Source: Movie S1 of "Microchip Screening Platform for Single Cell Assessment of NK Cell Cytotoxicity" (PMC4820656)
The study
The authors load human natural killer (NK) cells and target cells into a silicon-glass chip of small microwells (about 50 x 50 µm, 300 µm deep) and use fluorescence imaging to measure the cytotoxicity of individual NK cells.

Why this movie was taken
It is one of three example time-lapses of resting (not IL-2-activated) primary human blood NK cells confined with K562 leukemia cells. The view is apparently one microwell, shown as a single colour composite. By the paper's figure colours, which the movie probably shares, NK cells (calcein red-orange) are blue; targets carry calcein green (green, retained while the membrane is intact) and DDAO (red, binds amines and remains after death). A dying target loses green and its red increases. Imaged with a 10x objective every 3 min in a 12-h experiment; the printed clock (h:min:s) runs from 00:00:00 to 10:18:00. No scale bar is evident.

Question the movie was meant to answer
How does a resting NK cell behave with the target cells in its well, and do any targets die, how many and when?

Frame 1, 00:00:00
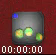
A single resting NK cell shares a microwell with three K562 leukemia cells, and all three targets begin the experiment alive. Each K562 cell holds calcein green, so its esterases have worked and its plasma membrane is sealed; the smaller corner cell is clearly dimmer than the other two from the start, probably because it took up or converted less dye. DDAO is already present, concentrated on a different side of each cell, which argues against a simple channel offset and suggests uneven labelling or compartments within the cell. Live targets in other wells of this study show the same one-sided DDAO. This starting signal is therefore not a sign of death; death should appear as calcein loss with rising DDAO.

The NK cell, smaller than its targets and marked by calcein red-orange, sits in the corner diagonally opposite one K562 cell and touches none of them. It must migrate to make contact, because killing through lytic granules requires an immune synapse. K562 cells are known to lack most surface MHC class I, so they engage inhibitory receptors weakly while displaying ligands for activating ones. In other work, a committed NK cell releases perforin and granzymes, which permeabilize the target or drive its apoptosis. Resting NK cells usually need a combination of activating signals to kill, but K562 is one target they can lyse without IL-2 (PMC3945532), so individual variation matters. Confinement makes encounters likely, so the well tests whether this cell searches, attaches, kills, and moves on to another target.

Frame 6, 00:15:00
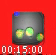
The NK cell has not begun an attack: fifteen minutes in, it is still in its corner and touches no target. It presses closer to the adjacent wall, moving only a few micrometres, less than its own width, and never crosses toward the K562 cells. It may be probing the wall or drifting passively, and these frames cannot separate the two. Slow or absent early migration would fit a resting cell that has not been primed by IL-2.

All three K562 cells keep their calcein, so their membranes remain sealed. Their DDAO-rich regions shift, most clearly in the corner cell, where the patch moves from the wall-facing side toward the upper edge. The cells are probably rolling, or their labelled compartments are rearranging, which again argues against a fixed channel offset. The sudden DDAO-channel jump lies outside the well, with no matching rise in the targets, so it does not report death.

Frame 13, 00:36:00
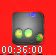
The NK cell has left its corner and is now searching the well, so the earlier suggestion of slow or absent migration does not hold. It elongates and crawls down toward the left-hand K562 cell, slows near it at about 21 to 24 minutes, then moves across to just above the middle one by 30 minutes. It then turns away and reaches the opposite wall by 33 minutes. If the well is 50 µm wide, it covers roughly 1 to 4 µm per minute. The stretched, changing shape and repeated turns favour active, actin-driven crawling over drift.

It comes very close to both targets, and a brief touch is possible at this resolution, but it neither rounds up nor stays. Stable synapses normally require integrin adhesion and sustained activating signals, so this resting cell probably did not cross its commitment threshold. All three K562 cells keep their calcein, so no lethal hit is evident yet.

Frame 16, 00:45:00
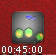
The NK cell is still searching and has not engaged a target. It follows the wall into the corner on the same side as the corner K562 cell, slowing from about 2 to 1 µm per minute (if the well is 50 µm wide) and bending around the corner by 42 minutes. It then reverses, leaves the wall and covers roughly 10 µm in the next 3 minutes. By 45 minutes it is stretched along its path, with a broad, bright front and a thinner, dimmer rear, as expected of a polarized lymphocyte with a trailing uropod, though the resolution is too low to identify one.

The wall probably guides the cell until the corner blocks its front and it repolarizes, perhaps by building a new actin-rich front elsewhere. A clear gap remains between it and every target, so this turn gives no evidence of attraction to one. All three K562 cells keep their calcein, so the earlier close passes have produced no visible membrane failure.

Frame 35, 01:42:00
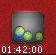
The NK cell moves from searching to close, repeated contact with the left-hand K562 cell, and from about 1:24 it no longer leaves its side. It first returns to its starting corner by 54 minutes, crawls back between the targets, touches the top of the middle cell at 1:09 and reaches the left-hand cell's upper edge at 1:12. It then backs off to the wall, about 3 µm clear of the target at 1:15 to 1:18 (if the well is 50 µm wide), before squeezing between target and wall at 1:24, rounding underneath by 1:30, sitting in the cleft with the middle cell from 1:33 to 1:39 and overlapping the left-hand cell's lower edge, now compact, by 1:42.

Nearly 20 minutes of unbroken contact, unlike the earlier brief passes, suggests adhesion, probably through integrins such as LFA-1. Steps of 10 to 16 µm in 3 minutes look like crawling over the surface rather than a fixed synapse, though the compact shape at 1:42 could mark the start of arrest. Confinement could also keep the cells together.

The targets move with it: while the NK cell is wedged in the cleft, the middle cell rises about 6 µm, then drops about 10 µm by 1:42, and the left-hand cell's DDAO patch turns to its upper right. Pushing, pulling and rolling are all likely. All three targets keep their calcein, so contact has not yet produced visible killing.

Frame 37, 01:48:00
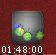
The NK cell keeps hold of the left-hand K562 cell but has not settled into a fixed synapse, so the compact shape at 1:42 was not the start of lasting arrest. It moves from the target's lower edge to its upper wall-facing side by 1:45, at least 15 µm in 3 minutes if the well is 50 µm wide. It then slows, and by 1:48 lies across the target's top with an irregular, spread outline.

The target shifts about 5 µm upward along with the NK cell, then drops back by 1:48 while the two stay in contact. This suggests mechanical coupling: integrin adhesion probably lets the crawling NK cell drag or push its target. Brief detachment and reattachment between frames remains possible. The slower, spread contact could be a new attempt at a synapse, but granule polarization cannot be seen here.

All three targets keep calcein. The DDAO-channel flash at 1:45 again fills the area outside the well, and the target shows no lasting rise, so no killing is evident.

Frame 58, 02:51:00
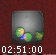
The NK cell gives up its hold on the left-hand K562 cell, transfers to the middle one and scans around it, returning at times to its neighbours. At 1:51 it lies in the cleft between the two; by 1:54 it and the middle cell have dropped together toward the wall, about 20 µm in 3 minutes for the NK cell (if the well is 50 µm wide), and it is wedged between the middle and corner cells, touching both. It overlaps the middle cell's face at 2:03 to 2:06 and again at 2:30, probably crawling over or under it, sits between middle and corner cells once more at 2:21 with fine extensions toward each, passes beneath the left-hand cell at 2:42 to 2:45, and ends in the cleft against the middle one at 2:51.

Most steps are 6 to 20 µm in 3 minutes, so it is circling rather than arresting. This resembles the motile scanning described in similar wells with other targets, where it was commoner after IL-2 (25% of conjugates) than in resting cells (8%; PMC3945532). Adhesion is strong enough to keep it near targets, and to push or pull them, but probably without the sustained activating signal needed to stop.

The middle cell's calcein persists through each overlap, so its membrane remains sealed; the pinkish contact zone is NK signal over its DDAO patch, not evidence of death. The corner cell has been dimmest since the start, and all three cells have faded gradually to about three quarters or four fifths of their initial calcein. A shared decline suggests bleaching or slow dye loss rather than injury of one cell.

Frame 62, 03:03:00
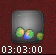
The NK cell now concentrates on the middle K562 cell, moving around or across it rather than alternating between two targets. It stretches through the cleft on the cell's upper left at 2:54, lies beneath it at 2:57, overlaps its upper right at 3:00, and is back at its lower left by 3:03. Each of the last three steps spans roughly 11 to 14 µm in 3 minutes (if the well is 50 µm wide), at least 4 µm per minute, so it is crawling as fast as in its earlier search. The route between views, over, under or around, cannot be resolved.

Such speed argues against a stable synapse: adhesion probably holds it near the target while stop signals remain too weak for arrest. The middle cell rises about 5 µm, probably pushed or pulled, and its DDAO patch shifts as though it rolls slightly.

All three targets keep calcein. The corner cell looks rounder again but small and still relatively dim, without NK contact, so there is no evidence of killing.

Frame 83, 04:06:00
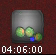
The NK cell now shifts its attention from the middle K562 cell to the corner one, which it had so far met only briefly. It touches the corner cell's edge at 3:06 while overlapping the middle cell, climbs onto the corner cell's upper side by 3:15, clear of the middle one, and is beneath the middle cell at 3:21 to 3:24. It returns to the corner cell by 3:27, flattens against the wall at 3:33 with briefly weaker signal, which recovers and so was probably focus or spreading, and overlaps the corner cell's lower edge at 3:45. From 3:48 it lies in the cleft between both targets, moving only 3 µm or less per view (if the well is 50 µm wide) and becoming compact. This could be slowing toward a synapse, but an earlier compact pause did not last.

The corner cell leaves its wall by about 3 to 4 µm while the NK cell is beneath the targets and is back by 3:36, so the NK cell may be shifting it. It stays dimmer in calcein than its neighbours, as from the start, and has faded only a little further than they have. That is weak evidence for an NK hit; slow leakage is possible. The middle cell's DDAO patch spreads across its face, probably because the cell rolls, while its calcein persists. No target has visibly died after four hours.

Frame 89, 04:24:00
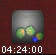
The NK cell has slowed beside the corner K562 cell, making this the best candidate so far for a lasting conjugate, though not a proven synapse. From 4:06 to 4:21 it stays compact in the cleft, averaging under 1 µm per minute (if the well is 50 µm wide), compared with at least 4 during its earlier circling. It often abuts both the corner and middle cells, and at 4:21 its signal overlaps the corner cell's edge. By 4:24 it slides about 5 µm down, parting from the middle cell but keeping the corner cell's lower edge. Adhesion and activating signals may be holding it here, but crowding in the cleft could also slow it, and the slide argues against full arrest.

The middle cell shifts a few micrometres away, perhaps nudged. The corner cell's DDAO-rich side mostly faces the NK cell, but that patch was there before and has not clearly intensified. Its calcein remains low but present, so there is still no evidence of a lethal hit.

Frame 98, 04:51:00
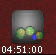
The NK cell stays beside the corner K562 cell, extending a slow, close association that has now lasted about an hour, but it still shows no sign of having delivered a lethal hit. It remains compact and shifts only about 4 µm or less between views (if the well is 50 µm wide), with none of the rapid circling seen earlier. It stays against or nearly against the corner cell throughout. At 4:39 it slides down beneath that cell's lower edge, clear of the middle one, then climbs back into the cleft by 4:45 to 4:48, where it overlaps the corner cell's edge and also abuts the middle cell.

This small local movement suggests adhesion with intermittent or weak activating signals, rather than a firmly locked synapse; crowding or simple resting in the cleft could look the same.

The corner cell keeps its dim calcein, and its DDAO-rich, NK-facing side shows no sustained rise. In another well of this study, two K562 cells attacked by a resting NK cell each lost all visible calcein between consecutive 3-minute views. In similar wells other killed cells leaked more slowly after a first abrupt drop (PMC2980494). Neither pattern appears here, although slower apoptosis cannot be excluded. The other two targets remain calcein-positive.

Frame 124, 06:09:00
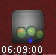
The NK cell ends its long stay in the cleft without any sign of having killed a target. Until 5:42 it remains compact, almost motionless, touching or nearly touching both the corner and middle K562 cells. At 5:45 it moves about 7 µm up (if the well is 50 µm wide) and wedges between the two, and until 5:51 its signal overlaps the corner cell's edge, the tightest contact of this period. It slips back down by 5:54, stays under both cells until 6:03, then moves away at 6:06 and by 6:09 lies by the wall, clear of all three.

The association lasted roughly two hours, so lack of time near targets is unlikely to explain the absence of killing. Activating signals were probably too weak for effective granule release. Rest in the cleft also remains plausible: in similar wells, low-motility periods of resting NK cells averaged over four hours, whereas their conjugates with a different target averaged about half an hour (PMC3945532). In other work, lytic NK cells often detach as the target dies, but here all three keep calcein. The departure therefore looks non-lytic, although delayed apoptosis cannot be excluded.

The corner cell's DDAO-rich side turns from facing the NK cell toward its upper edge without a sustained rise, suggesting rolling.

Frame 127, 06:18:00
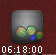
The NK cell's departure was brief: it turns back and re-engages the middle K562 cell within minutes. It stays by the wall until 6:12, sending short extensions toward the targets and sideways, then moves about 7 µm by 6:15 (if the well is 50 µm wide) to abut the middle cell's lower edge, next to the corner cell. By 6:18 it has shifted only slightly and keeps that contact. The extensions probably reflect actin-driven repolarization, and the return fits repeated, low-commitment probing rather than loss of motility. Slowing could begin another adhesion, but earlier pauses did not last.

The middle cell's DDAO patch moves to the side facing the NK cell. This began before contact and the cell's calcein remains strong, so rolling explains it better than a lethal hit. The corner cell's DDAO cap looks sharper and the cell slightly smaller, but the cap faces away from the NK cell and dim calcein persists. No target has visibly died.

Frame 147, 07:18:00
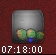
The NK cell keeps probing the middle K562 cell and does not lock onto it, so the renewed contact at 6:18 was not the start of a stable synapse. By 6:21 to 6:27 it has dropped back to the wall. By 6:39 it reaches up again with one end against the target, and at 6:48 it lies flattened along the target's lower left edge. It is between the middle and corner cells at 6:57, then back beneath the middle one at 7:09 and 7:18, now compact. This shuttling along one target's underside suggests weak, renewable adhesion, probably without enough activating signal to arrest and commit its granules; crowding against the nearby wall may also keep it there.

The NK cell is also getting smaller in its own label: by 7:12 to 7:18 its total calcein red-orange is about a quarter below its level near 6:30, while its brightest part is unchanged. Rounding up, gradual dye loss or overlap by the target could each contribute.

The middle cell's DDAO patch moves to its upper left, away from the NK cell, and the left-hand cell's becomes a sharper band on its far side without NK contact. Rolling, which turns the patch edge-on, fits better than a hit. All three targets keep calcein, so none has visibly died.

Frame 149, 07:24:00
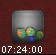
The NK cell keeps its loose hold beneath the middle K562 cell, and this short stretch adds little sign of commitment. It slides about 5 µm along the target's underside toward the corner cell by 7:21, then drifts partway back by 7:24 (if the well is 50 µm wide), staying compact and at or very near the target's edge. That is slower than its earlier circling and resembles its previous pauses, so weak adhesion or rest near the wall fits as well as a forming synapse.

The middle cell moves about 2 to 3 µm away from the wall and the NK cell follows. The NK cell may be pushing it, but the other two targets also shift slightly the same way, so passive drift could contribute.

DDAO sharpens in the left-hand cell and shrinks to a small spot in the corner cell, neither touched by the NK cell, so rolling or a focus change is likelier than injury. All three targets keep calcein; none has visibly died.

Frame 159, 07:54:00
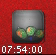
The NK cell is now losing its calcein red-orange, so the attacker, not a target, shows the first strong sign of failure. Until 7:33 it stays fairly bright, dropping toward the wall with small side extensions. By 7:39 it is back beneath the middle K562 cell, but its signal has begun to weaken. It then fades step by step: the total falls to roughly half of its 7:24 level by 7:48 and about a quarter by 7:54, leaving a faint, narrow remnant separated from the target.

All three targets keep calcein, and their slow, shared fading does not speed up, so general bleaching or a failed exposure is unlikely. Loss spread over 15 to 20 minutes is slower than the almost instant emptying of K562 cells killed in another well, and resembles a membrane that leaks gradually, as in death; the cause is not visible. Movement out of focus or dye export remains possible, and the roughly 6 µm shift at 7:45 to 7:48 (if the well is 50 µm wide) could be crawling or drift.

The left-hand target's DDAO patch is brighter and more compact than an hour earlier, but it stays confined to one side and the NK cell is not beside it, so no killing is evident. The DDAO-channel surge at 7:54 lies outside the well.

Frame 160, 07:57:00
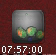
The NK cell stays faint and nearly still beside the wall, clear of the middle K562 cell, and goes on losing calcein red-orange. Its signal is spread over a broader, rounder patch than at 7:54, but the total over the whole patch has dropped by about a quarter in 3 minutes. That is the same fractional pace as the steps before, so shape alone does not explain it and dye loss is probably continuing. Its centre shifts only about 1 to 2 µm (if the well is 50 µm wide), with no sign of the earlier crawling. The steady, unrecovered decline supports a leaky or dying cell more than a brief flicker. The remaining signal means that dye loss is incomplete, and an out-of-focus or dye-exporting living cell is still possible.

All three K562 cells keep their calcein, including the dimmer corner cell. Their DDAO patches change only slightly in shape and position, probably through small rolls, with no rise that would report death. The NK cell is therefore fading with no visible kill.

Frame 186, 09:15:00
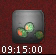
The NK cell has almost lost its calcein red-orange and shows no recovery of searching or attack, which strengthens the case for a dying cell with a leaky membrane. Its total signal is down to about one seventh of its 7:24 level by 8:00. The faint remnant stays near the wall, shifting a few micrometres (if the well is 50 µm wide); it is barely detectable by 8:36, faintly visible at 9:03 and almost gone at 9:15. Such small reappearances could reflect focus or tumbling; dye export by a living cell remains possible, and without label its contacts can no longer be followed reliably.

The targets become more active at their surfaces. The middle K562 cell carries a short spike at 8:00 and a pointed tip at 8:24, both gone within minutes, which looks like blebbing or local protrusion. It dips toward the wall at 8:06, then moves about 8 µm away by 8:24, and comes to rest against the left-hand cell. The NK remnant stays below it, so passive drift or target shape change can probably move it too, weakening earlier inferences of NK pushing. Its calcein stays strong, with no step down. The left-hand cell's pointed upper lobe rounds up with calcein retained, while its DDAO patch is brighter than two hours earlier yet still one-sided. The corner cell is still dim but calcein-positive; its DDAO patch shrinks rather than rising. No target has visibly died.

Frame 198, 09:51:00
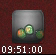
The NK cell remains almost devoid of calcein red-orange and shows no renewed attack. A small spot is faintly visible near the wall at about 9:18 to 9:27, flickers in and out, and lies about 3 µm closer to the middle K562 cell at 9:36 to 9:45 (if the well is 50 µm wide); it is undetectable by 9:51. A shrunken, leaky remnant tumbling through focus would explain this, but weak residual movement, or a living cell that exported its dye, cannot be excluded.

The targets' surfaces are active again. The middle K562 cell is irregular by 9:30 and pointed at 9:33, with a small rounded body at its lower edge, smooth at 9:39, jagged with a side protrusion at 9:45, and round again by 9:51. Reversible blebbing or actomyosin-driven shape change fits best; the small body could be a bleb, a vesicle or NK debris. In similar wells about half of the slowly dying targets blebbed, but those cells also lost a large share of their calcein (PMC2980494). Rounding up with steady calcein and no spreading of DDAO argues against membrane failure here.

The left-hand cell becomes rounder while its DDAO patch shifts, and the corner cell stays dim but calcein-positive. No target has visibly died.

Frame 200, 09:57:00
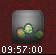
The corner K562 cell is the most active this time: still round at 9:54, by 9:57 it has become angular, with a point reaching about 2 µm toward the middle cell (if the well is 50 µm wide). A change this quick in a calcein-positive cell probably reflects local cortical contraction or a bleb, though a roll that shows a different profile could contribute. Its DDAO patch sharpens but does not spread through the cell, and its dim calcein persists, so this is not yet the pattern of death.

The middle and left-hand cells stay close together and hold their calcein while their DDAO patches shift slightly, consistent with small rolls. A tiny bright body lies beside the corner cell at 9:51, and one is at the middle cell's edge at 9:57; these could be blebs, vesicles or NK debris, and need not be the same object. The NK cell gives no recognizable calcein red-orange signal, so these shape changes cannot be linked to an attack.

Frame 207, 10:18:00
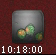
The resting NK cell ends the movie with no visible kill: all three K562 cells still hold calcein at 10:18. Its calcein red-orange returns only as a faint trace near the wall from about 10:06, briefly as two small spots at 10:12, with a gap below the middle target. A fragmented, leaky remnant passing through focus fits best, though a dye-depleted living cell remains possible.

The targets keep changing shape without it. The corner cell's point at 9:57 is gone by 10:00, so that deformation was transient. Its DDAO later lies along the wall-facing side, but its dim calcein persists. The middle cell forms an upper point between 10:06 and 10:12 that remains at 10:18, probably cortical protrusion or blebbing. The left-hand cell's DDAO looks strong for its calcein, but it remains patchy and the cell shows no abrupt calcein loss. Over the whole movie calcein falls gradually to about half in the left-hand and middle cells and two fifths in the corner cell, which fits bleaching or slow dye loss.

Overall, the NK cell searched and repeatedly contacted targets for over seven hours, so failed encounter does not explain the lack of killing. Resting NK cells in two other wells of this study killed two and eight K562 cells, so the resting state alone does not explain it either; weak signalling or low lytic capacity in this individual cell is likelier. The authors' description lists a well with no kills and reports no killing outside the sequences shown, which argues against later target death.

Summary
A resting NK cell kills by finding a target, adhering to it, integrating activating and inhibitory signals, and then releasing perforin and granzymes at a synapse. Here the early steps are visible, but the lethal one is not. The NK cell begins in a corner, away from three calcein-positive K562 cells, and is crawling by 0:18. It passes two targets closely, stays against the left-hand one from about 1:24, then from 1:51 to about 3:12 scans mostly around the middle one, with returns to the left-hand cell and brief contacts with the corner cell. It turns to the corner cell from 3:15, slows in the cleft between corner and middle cells from about 3:48, wedges tightly between them at 5:45 to 5:51, and leaves only at 6:06. It then shuttles along the middle cell's underside until about 7:45. This scanning, slowing and leaving suggests adhesion with too little activating signal to commit. Its calcein red-orange weakens slightly before 7:24, then falls steadily from about 7:36 to roughly a seventh of its 7:24 level by 8:00. It never resumes recognizable crawling, probably because it dies. All three targets retain calcein at 10:18.

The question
The resting NK cell searches actively and repeatedly contacts all three targets, without a sustained synapse being evident. No target visibly dies by 10:18, so the kill count is zero and there is no kill time. The movie answers this clearly for the recorded period: 0:00 shows three live targets, 1:48 and 5:51 show close contact without calcein loss, 7:54 shows the NK cell failing, and 10:18 shows three calcein-positive targets. Real kills look different: in another well, two K562 cells each lost all visible calcein between consecutive 3-minute views and then filled with DDAO. The authors' description includes a well with zero kills and reports none outside the sequences shown. The reason for not killing is answered only partly. Resting NK cells can lyse K562 (PMC3945532), and those in the two other wells killed two and eight, so individual variation is a better explanation than lack of IL-2 alone. Granules, synapse structure and activating signals are not visible, and brief contacts between frames could be missed.

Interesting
First, the NK cell loses most of its calcein over about 25 minutes while the targets keep theirs. Death with membrane leakage is likely; dye export or focus is less so (moderate confidence). The NK cell that killed eight targets in another well also fades after roughly eight hours, so limited survival or imaging stress, not failure to kill, may be the cause. A membrane-impermeant DNA dye and caspase reporter, with and without targets, light exposure or IL-2, would separate these.

Second, all three targets fade slowly, to about half in the left-hand and middle cells and two fifths in the corner cell, which was dimmest from the start. The shared course suggests bleaching or slow dye loss, with perhaps a little extra leakage in the corner cell (high confidence in the fading, moderate in the cause). Wells without NK cells, imaged at different light doses and with efflux inhibitors, would show how far this can bias death scoring.

Third, each target carries a DDAO-rich region that changes position, as live targets in other wells also do. Rolling of a fixed, unevenly labelled compartment probably explains this, though internal rearrangement could too (moderate confidence). The left-hand cell's patch also brightens after about 6:30 without NK contact or faster calcein loss, perhaps through rolling, focus or compaction as the cell shrinks slightly. Confocal imaging with surface and organelle markers would show whether such a patch could mimic an injury signal.

